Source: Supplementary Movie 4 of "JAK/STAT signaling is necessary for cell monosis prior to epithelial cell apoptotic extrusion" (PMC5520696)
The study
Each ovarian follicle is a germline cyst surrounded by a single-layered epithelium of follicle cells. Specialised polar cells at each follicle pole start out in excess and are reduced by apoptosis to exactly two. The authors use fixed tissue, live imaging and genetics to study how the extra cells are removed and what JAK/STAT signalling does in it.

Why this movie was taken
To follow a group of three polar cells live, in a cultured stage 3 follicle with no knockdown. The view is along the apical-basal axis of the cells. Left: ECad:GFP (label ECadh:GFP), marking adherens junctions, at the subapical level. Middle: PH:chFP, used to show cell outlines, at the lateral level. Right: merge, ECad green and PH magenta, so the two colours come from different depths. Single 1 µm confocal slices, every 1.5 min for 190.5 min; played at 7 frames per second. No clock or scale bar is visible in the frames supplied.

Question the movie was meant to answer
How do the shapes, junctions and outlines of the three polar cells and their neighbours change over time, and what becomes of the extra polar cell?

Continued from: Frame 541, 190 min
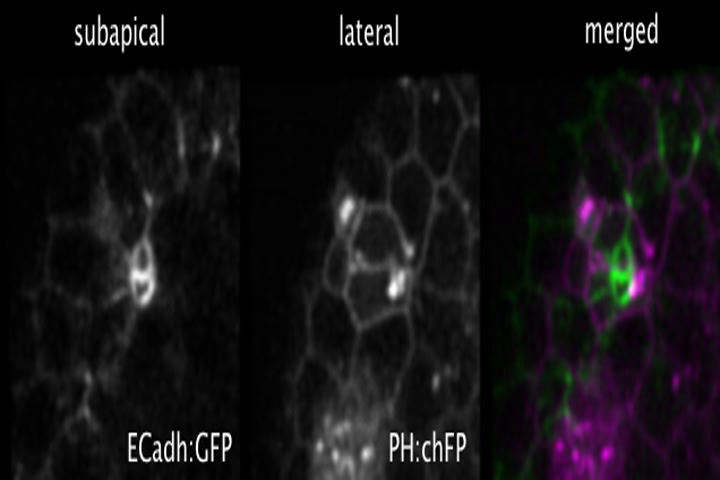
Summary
Polar cells at the follicle pole signal through Unpaired and, from other work, groups of three to six are cut to two by apoptosis by stage 5 (PMC9473917). Here three become two without a visible gap in the epithelium, in an order: wrapping, apical detachment, collapse, then sideways removal of the corpse. At 0 min the middle cell lies between a domed and a curved partner, its outline partly doubled as if already being wrapped. For about two hours its lateral profile alternates between angular, round and flattened without lasting shrinkage, while PH-marked folds or wrapping edges gather and disperse, mostly on its epithelium-facing side. Subapically, its apex is a small E-cadherin ring between the partners' compartments; it last shows an open centre at about 87 min, and by 117–129 only two loops with a shared bar remain. The lateral body then narrows by 128 min, is a small ring by 133 and loses its clear interior by 137. The partners nearly meet by 152 min and share a straight border by 173. Remnants move to both margins of the pair and persist at 190 min. Wrapping and squeezing by the partners probably assist, but the movie does not test this.

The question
The movie largely answers it. Lateral outlines show the middle polar cell deforming reversibly (0, 31, 70 min), collapsing (133–152 min) and being replaced by direct contact between its neighbours (173–190 min). E-cadherin shows three compartments when in focus (3–5, 51–69 and 83–87 min) and two afterwards, so the middle cell probably leaves the apical junctions between about 90 and 120 min, before its lateral body shrinks. The exact time is uncertain, because the cluster is out of focus at 102–112 min and a constricted remnant could hide in the bar. Many brightness changes, especially before 50 min, mirror those of ordinary junctions and are probably focal. The remains leave sideways on both sides of the pair. Single slices do not prove complete enclosure or engulfment, and no marker here reports caspase activity.

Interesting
1. The middle cell's apex disappears roughly 10–40 min before a collapse that takes only 10–15 min. Losing apical contact may be a step toward death rather than a result of it. In fixed follicles from the same study, Hid is described only in fully enveloped, apically detached, spherical polar cells, which fits. The order is fairly clear, the cause a guess. A live caspase sensor with full z-stacks would test it, as would blocking caspases to see whether wrapping and detachment still occur.

2. Membrane foci recur on the epithelium-facing flank long before collapse, and one group of remnants ends up there. This could mark a polarised site of folding, protrusion or later corpse transfer. The bias is clear; its meaning is uncertain. Labelling single polar cells with different membrane colours, together with myosin or actin reporters, would show whose membrane it is.

3. The corpse splits into fragments that leave on opposite sides. The outer one slides along the domed partner's flank, with hazy E-cadherin beside it, as if it carried junction protein away. A companion movie is described as showing follicle cells engulfing such corpses; whether surviving polar cells also take some up is unresolved here. Phagosome and lysosome markers, and loss of Draper in each cell type, would test this.

